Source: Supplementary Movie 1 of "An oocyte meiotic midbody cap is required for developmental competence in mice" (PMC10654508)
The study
The authors examine how the midbody, the transient structure between dividing cells, forms and what it does in mouse oocytes, whose meiotic divisions are very unequal and yield a large egg and a small polar body. They use fixed and live confocal imaging, drugs and laser ablation.

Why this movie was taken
It is part of the basic description of the oocyte midbody. One live oocyte from a CF-1 mouse, otherwise untreated, is filmed from Metaphase I through meiosis I cytokinesis. It overexpresses MKLP1-GFP, a kinesin-like protein used as a midbody ring marker (magenta), and is incubated in SiR-tubulin, which labels microtubules (green). Single panel. Confocal imaging, 15 optical sections through the oocyte every 20 min; how the sections were combined for display is not stated. The printed clock, read as hours:minutes, runs from -04:20 to 04:40; in the matching figure zero is Anaphase I onset. Scale bar 10 µm.

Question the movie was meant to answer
Where is MKLP1-GFP relative to the microtubules, and does its distribution change over time?

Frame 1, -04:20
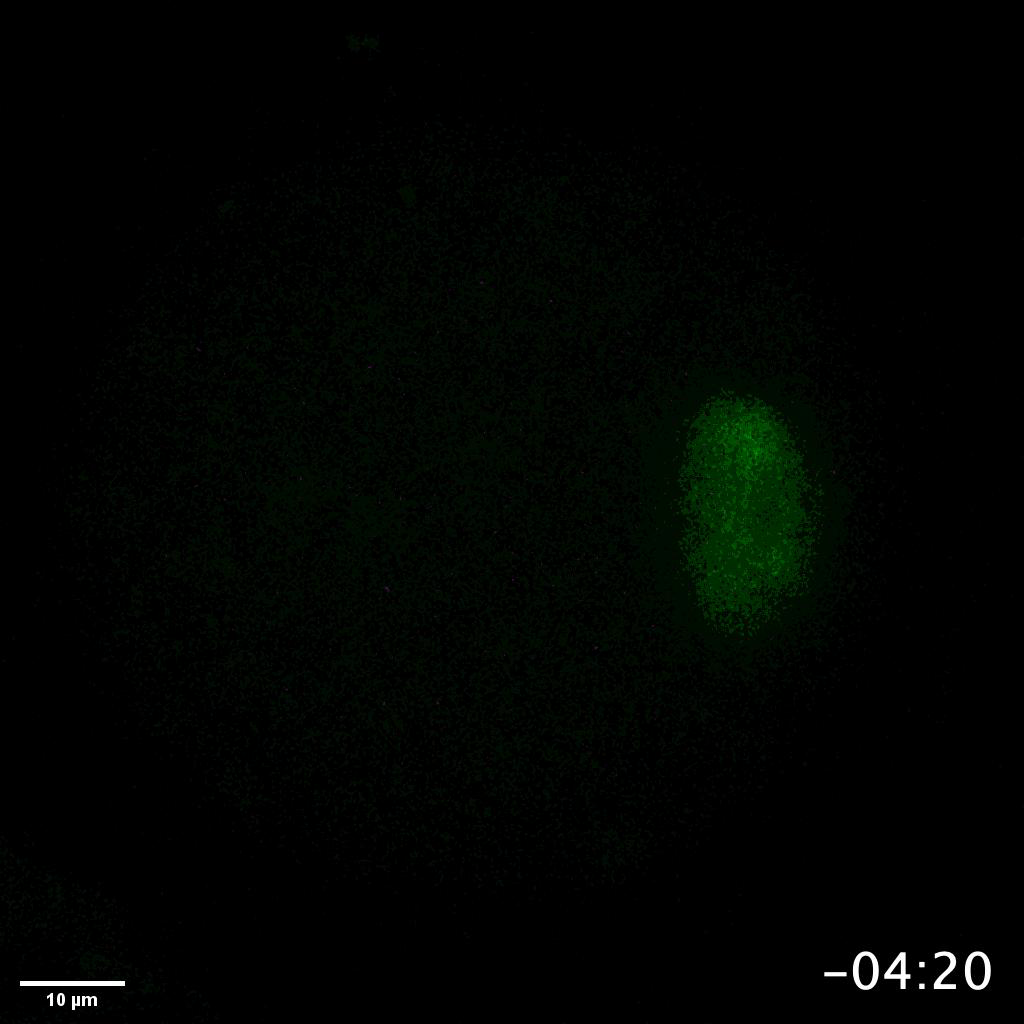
A mouse oocyte in meiosis I must separate its homologous chromosomes while discarding as little cytoplasm as possible. It builds a barrel-shaped spindle without centrioles, brings it to the cortex and cleaves off a small polar body, keeping the rest for the egg. Known from other dividing cells, MKLP1 is a plus-end-directed kinesin that pairs with a Rho-family GAP to form centralspindlin. Cdk1 phosphorylation restrains it until anaphase, when it bundles antiparallel microtubules at the spindle midzone and helps activate RhoA for furrowing. The closing furrow compacts that midzone into a midbody, with MKLP1 in its ring. The film tests where and when MKLP1-GFP joins the microtubules.

The oocyte is now in Metaphase I, more than four hours before anaphase. SiR-tubulin is concentrated in one compact spindle about 23 µm long and 13 µm wide, while the faint surrounding cytoplasm of this roughly 75 µm cell shows no comparable array. The spindle already lies well off-centre, with its apparent long axis roughly parallel to the nearest cortex, so it would probably have to reorient before extruding a polar body. MKLP1-GFP forms no visible band or focus on it; the protein is probably dispersed or still scarce, and the dim display cannot distinguish these.

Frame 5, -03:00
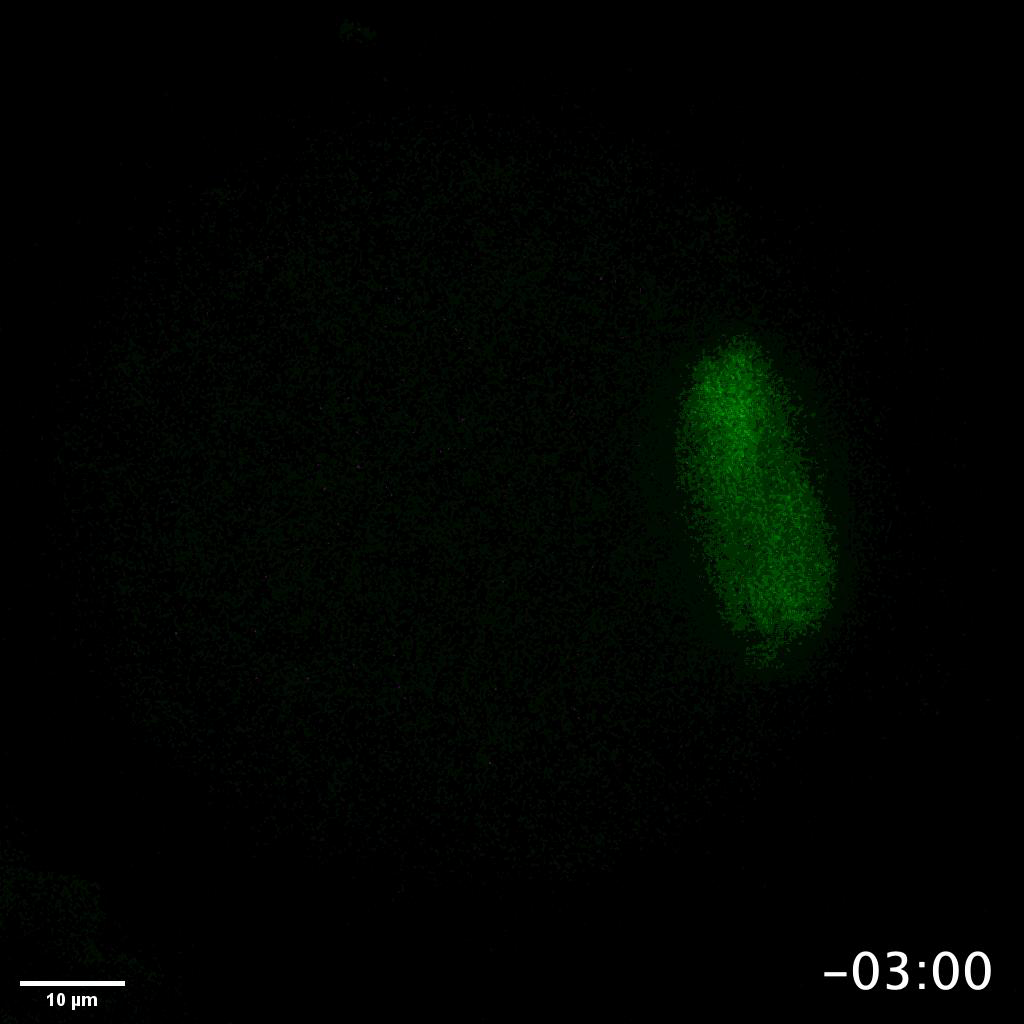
The oocyte is probably still maturing its Metaphase I spindle. Over 80 minutes the SiR-tubulin array lengthens from about 23 to 32 µm while its width hardly changes, with most of the gain made by -03:20. In other mouse oocyte work, kinesin-5 sliding of antiparallel microtubules and continued polymerisation stretch the early spindle into a longer barrel, and that could explain this slow growth. A spindle tilting into the imaging plane would also look longer. The somewhat stronger tubulin signal fits added microtubules, but also continued dye uptake.

The spindle stays near the same cortex and has not turned end-on to it. It swings obliquely and then partly back, so its orientation is not settled; actin-based forces probably help position it.

MKLP1-GFP still forms no band or focus, even on this longer array. A dense bipolar spindle is therefore not enough to concentrate it visibly, consistent with restraint before anaphase.

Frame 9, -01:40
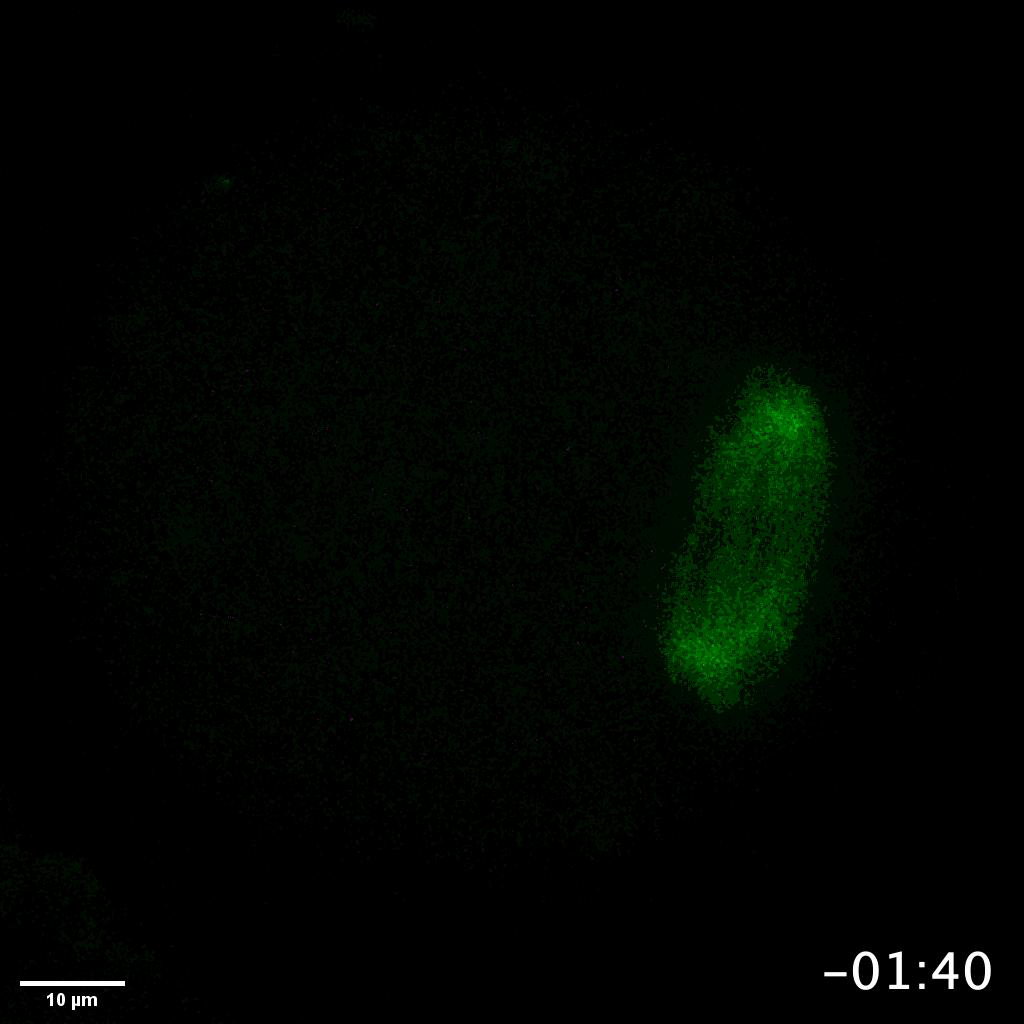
The oocyte is still holding a bipolar Metaphase I spindle, now at a steady length and increasingly organised toward its poles. The array stays near 32 µm, so earlier growth has given way to a plateau, probably a balance between outward sliding and polymerisation and the forces that gather or trim microtubules at the poles. SiR-tubulin becomes strongest near both ends, leaving a dimmer middle with faint lengthwise streaks. That fits minus ends gathering at broad acentriolar poles, in other mouse oocytes with help from dynein, NuMA and microtubule-organising centres, while chromosomes, unlabelled here, probably occupy the middle.

The spindle turns about 30° in one direction. The pole that had been closer to the cortex swings inward and the opposite pole swings outward, so it has pivoted without committing end-on, perhaps through uneven actin-based forces.

MKLP1-GFP still makes no equatorial band, so this polar organisation does not visibly recruit it before anaphase.

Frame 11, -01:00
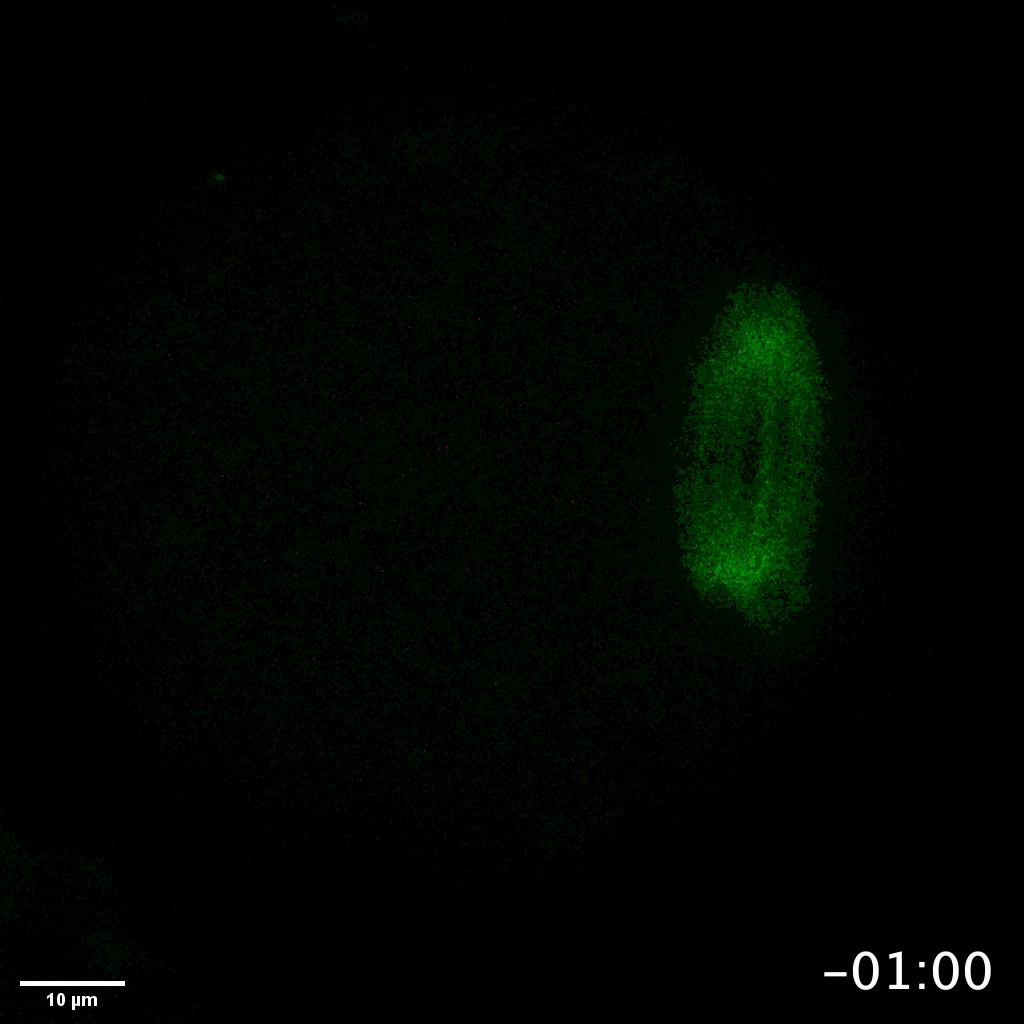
The oocyte is still in Metaphase I, with no sign yet of a central spindle. The spindle stays near 33 µm long with two tubulin-rich polar regions, so the balance of forces setting its length appears to hold. Lengthwise dark slots now open among the microtubule bundles near its middle. They are probably chromosomes excluding microtubules, or gaps between maturing kinetochore fibres, which in other mouse oocytes stabilise late in Metaphase I.

The spindle moves about 8 µm along the cortex and turns about 11°, mostly in the last 20 minutes, yet it stays within about 10° of parallel to the local surface. A rigid roll of the oocyte would give a similar combination, with a turn of roughly 17°, although actin-driven gliding beneath the cortex is possible. Some earlier swings may therefore have been rolling rather than spindle steering.

An hour before anaphase, neither pole has committed to the cortex. MKLP1-GFP still forms no midzone band, even where bundles are plain, so visible bundling alone does not concentrate it.

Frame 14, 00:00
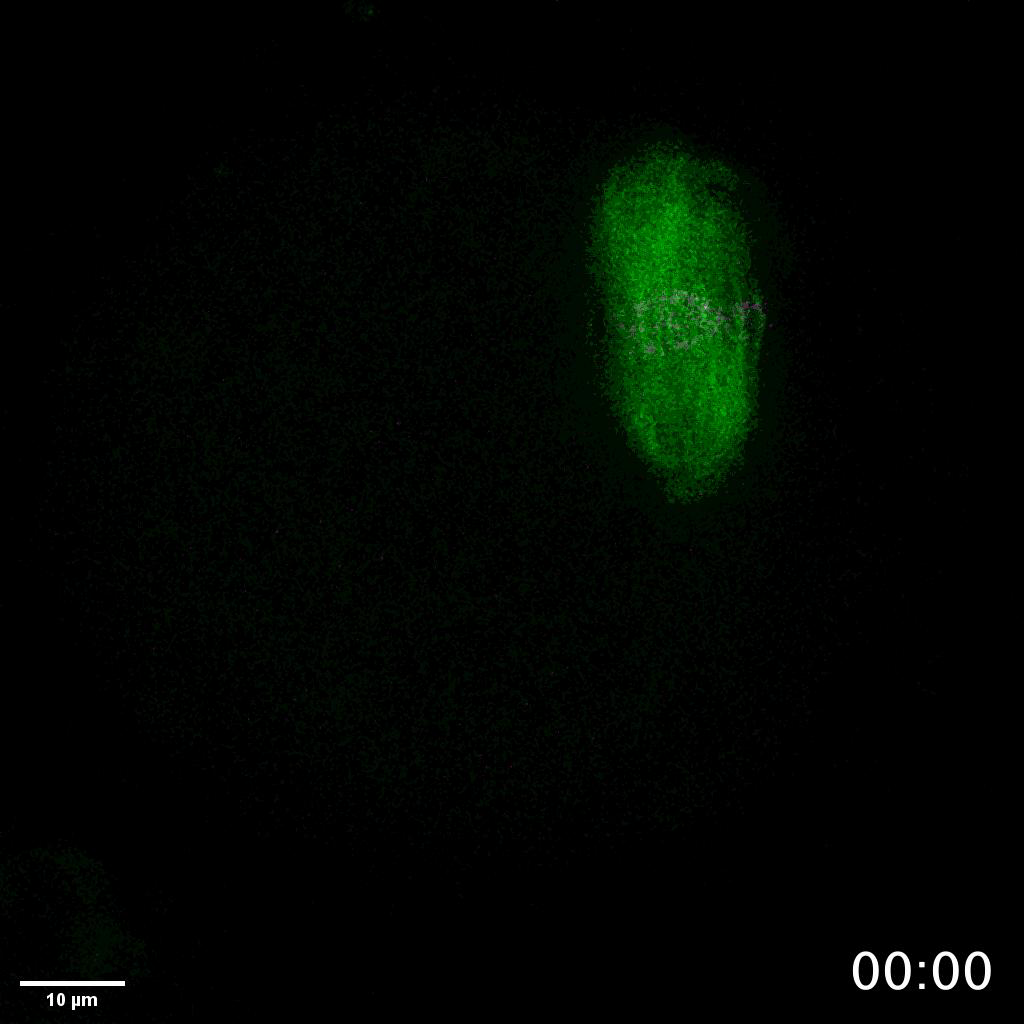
The oocyte has entered anaphase and is building a central spindle. The spindle first lengthens from about 33 to 38 µm and dims at its middle by -00:20, possibly the start of anaphase elongation, still without MKLP1-GFP. Within the next 20 minutes, MKLP1-GFP goes from no visible focus to a patchy equatorial zone about 12–14 µm wide and up to 6 µm deep. The abrupt arrival fits release from Cdk1 restraint as cyclin B falls, letting centralspindlin bind antiparallel overlaps.

MKLP1-GFP does not fill this zone evenly. Its spots outline a loop about 9 by 5 µm with a dimmer centre, and a smaller cluster lies at one flank. The protein may be marking bundles around the edge of a tilted midzone, or two uneven rows of young overlaps not yet aligned; the view cannot separate them. No furrow is evident.

SiR-tubulin now fills the formerly dim middle as streaks running through the zone, probably because homologues have left the equator and midzone bundles have formed. Dye uptake cannot easily explain so sudden a redistribution. The spindle appears shorter again, about 34 µm, so it may be tilted in depth.

The spindle has also turned about 30° relative to the nearest surface, leaving one pole close to the cortex and the other roughly 15 µm inside. This asymmetry probably marks the future polar-body side.

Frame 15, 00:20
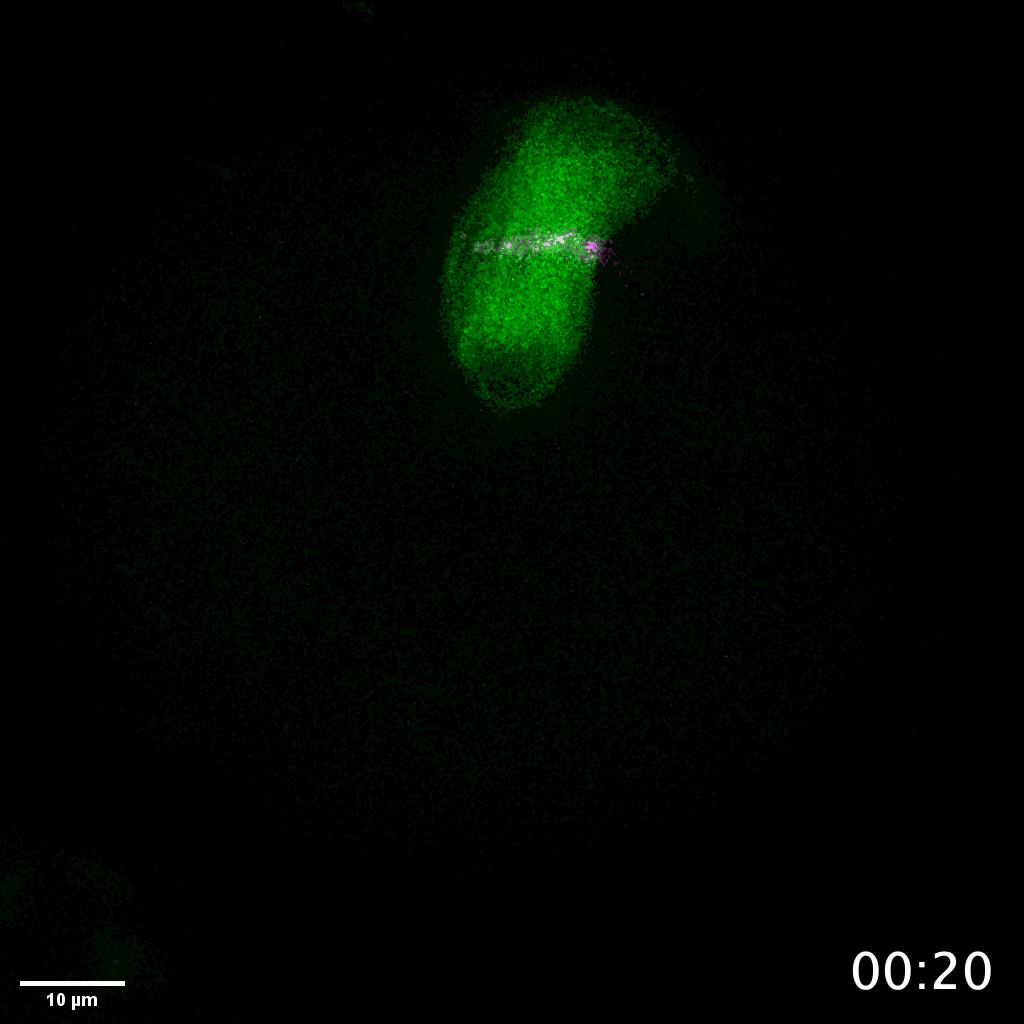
The oocyte is turning its anaphase spindle end-on to the cortex and pushing the outer half into the forming polar body. The spindle was about 60° off perpendicular to the local surface at 00:00 and is now within about 20°, while the cell outline over its outer end bulges out by roughly 5 µm. In other mouse oocytes, Cdk1 inactivation triggers formin-dependent actin that drives the anaphase spindle into the cortex, and an angled spindle with one pole anchored there can still make a small polar body [PMC6168559]; the same may be happening here. Rolling may add to the roughly 14 µm shift, but in-plane rolling would turn the axis the other way.

MKLP1-GFP changes from the deep, patchy zone to a line about 2 µm deep and still roughly 13 µm across, and its summed signal about doubles. Centralspindlin is probably accumulating on overlaps that shorten and align. The reorientation may also bring a tilted midzone edge-on, so not all of the sharpening need be compaction. At this width it is not yet a midbody.

The microtubule array bends at this line, with a notch on one flank where one of the brightest MKLP1-GFP spots extends slightly beyond the SiR-tubulin edge. Centralspindlin may be meeting the equatorial membrane there and promoting RhoA activity, so one-sided furrowing has probably begun, although the membrane is unlabelled.

At the inner end, SiR-tubulin thins and becomes mottled, probably as polar microtubules disassemble and chromosomes exclude dye.

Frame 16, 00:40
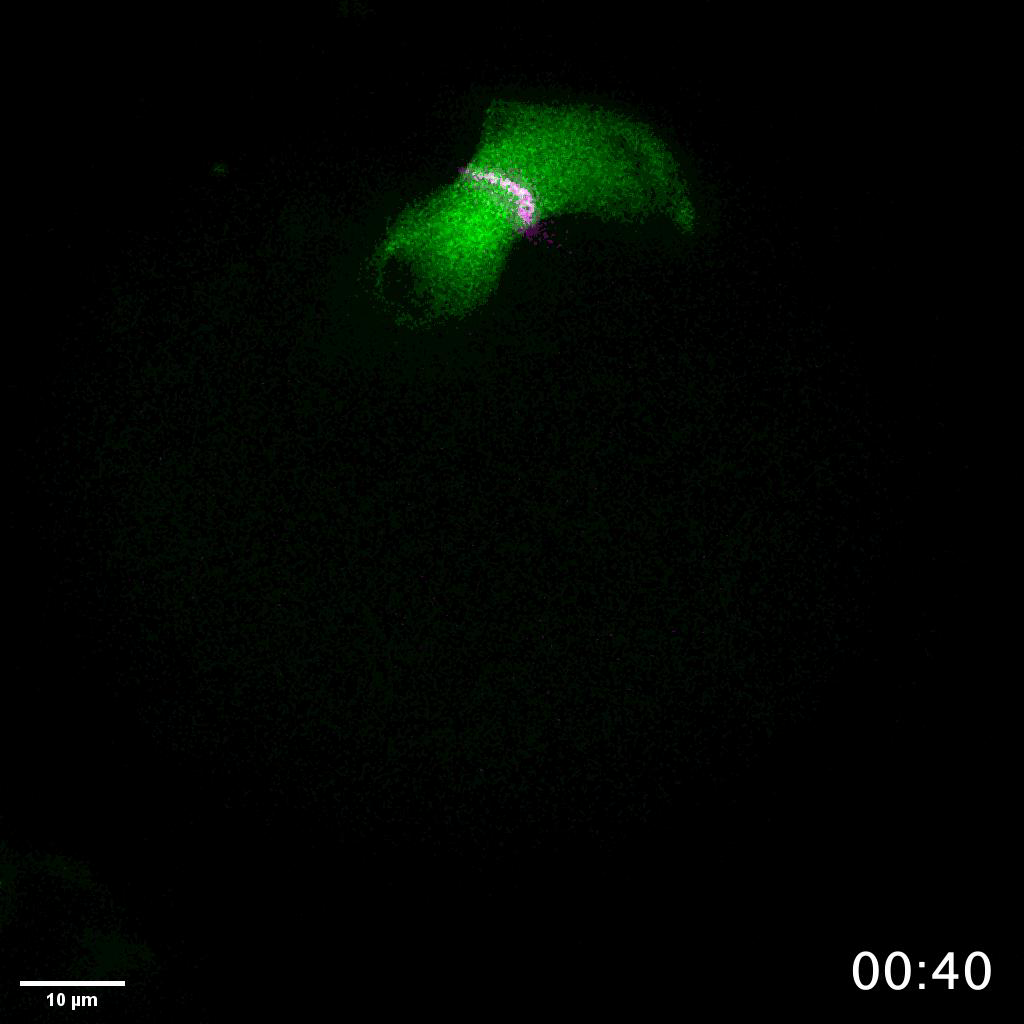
The oocyte is now furrowing around its central spindle, squeezing the midzone across its width. The microtubule bundle at the MKLP1-GFP line narrows from about 13 to 8 µm and is indented on both flanks. This strengthens the case for cytokinesis, since bending alone would mainly notch one side. RhoA-driven actomyosin is probably pulling the equatorial membrane inward.

MKLP1-GFP becomes brighter and more continuous, curving into an arc that bulges about 2 µm toward the polar-body side. Its summed signal rises by roughly half, so packing the same protein into a narrower waist is not enough; further recruitment probably contributes, unless more of the band has come into focus. Its ends now reach past SiR-tubulin on both flanks, fitting centralspindlin at the membrane. The arc may be a cap-like sheet or part of a tilted ring, but no closed ring is resolved.

SiR-tubulin clears from a pocket about 5 µm wide at the inner end, probably around the egg's chromosomes, while staying strongest beside the midzone. The outer half spreads about 23 µm along the cortex, and the inner half swings roughly 35° away from perpendicular toward the surface. The waist moves about 6 µm along the cortex in the opposite sense to this turn, so in-plane rolling cannot explain it. The array is being bent at its waist, perhaps by furrowing that is stronger on one side.

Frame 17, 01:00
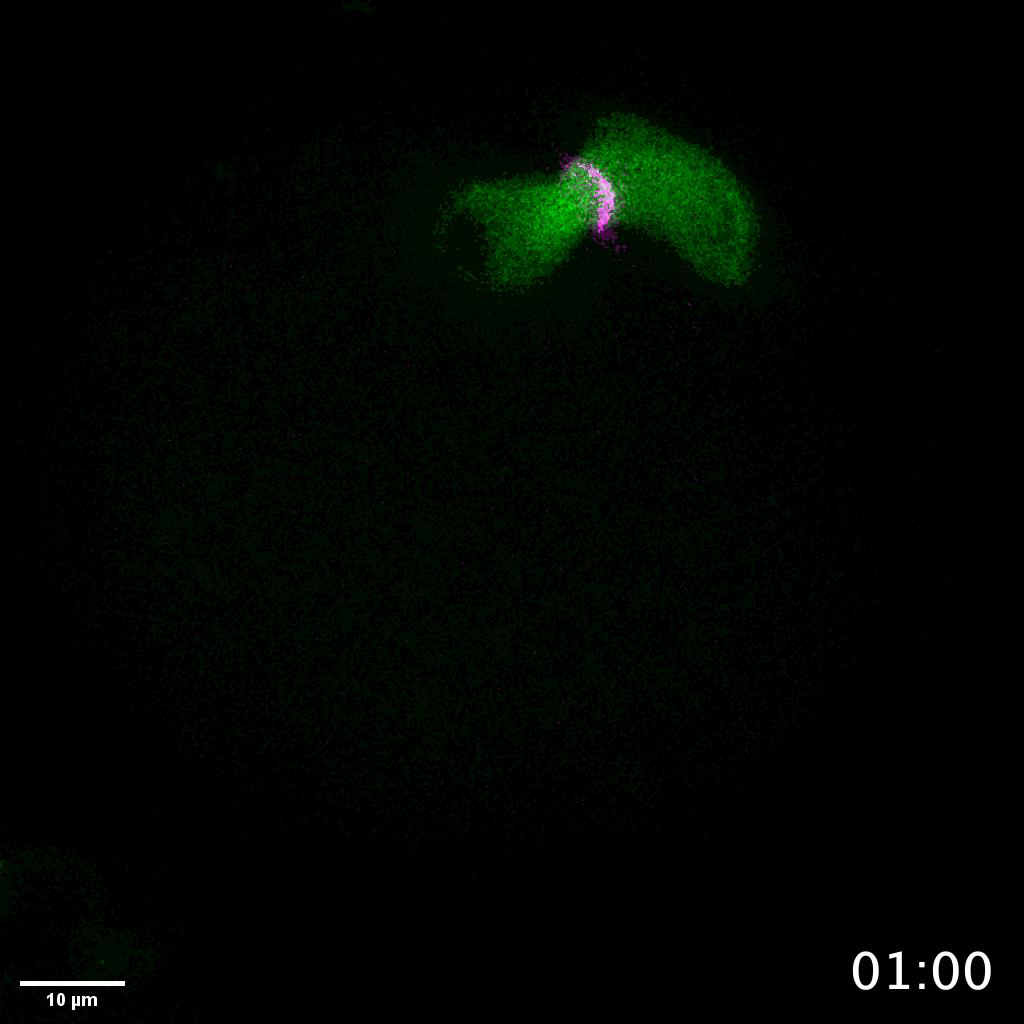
The oocyte is still in cytokinesis, but its furrow is now closing slowly. The microtubule waist narrows only from about 8 to 7 µm, against about 5 µm in the previous 20 minutes. The packed midzone bundle probably resists the actomyosin ring and must be compacted or trimmed before a midbody can form; tilt could also hide some constriction.

MKLP1-GFP stays at the waist as an arc bulging about 2 µm toward the polar-body side, with faint ends reaching past SiR-tubulin. A weaker haze on its egg side becomes clearer. It may be another part of a tilted ring or curved sheet, or centralspindlin along bundles not yet gathered at the overlap.

The egg-side microtubules now fan inward from the waist to the still-clear chromosome pocket. Their SiR-tubulin dims but remains strongest near the midzone, suggesting disassembly spares the stabilised overlap. The waist moves about 8 µm along the cortex, and the egg half turns about 18°, as a roll of the whole oocyte would produce. The polar-body half turns further, nearly 30°, so it is probably also bending at the bridge to follow the surface of the small cell.

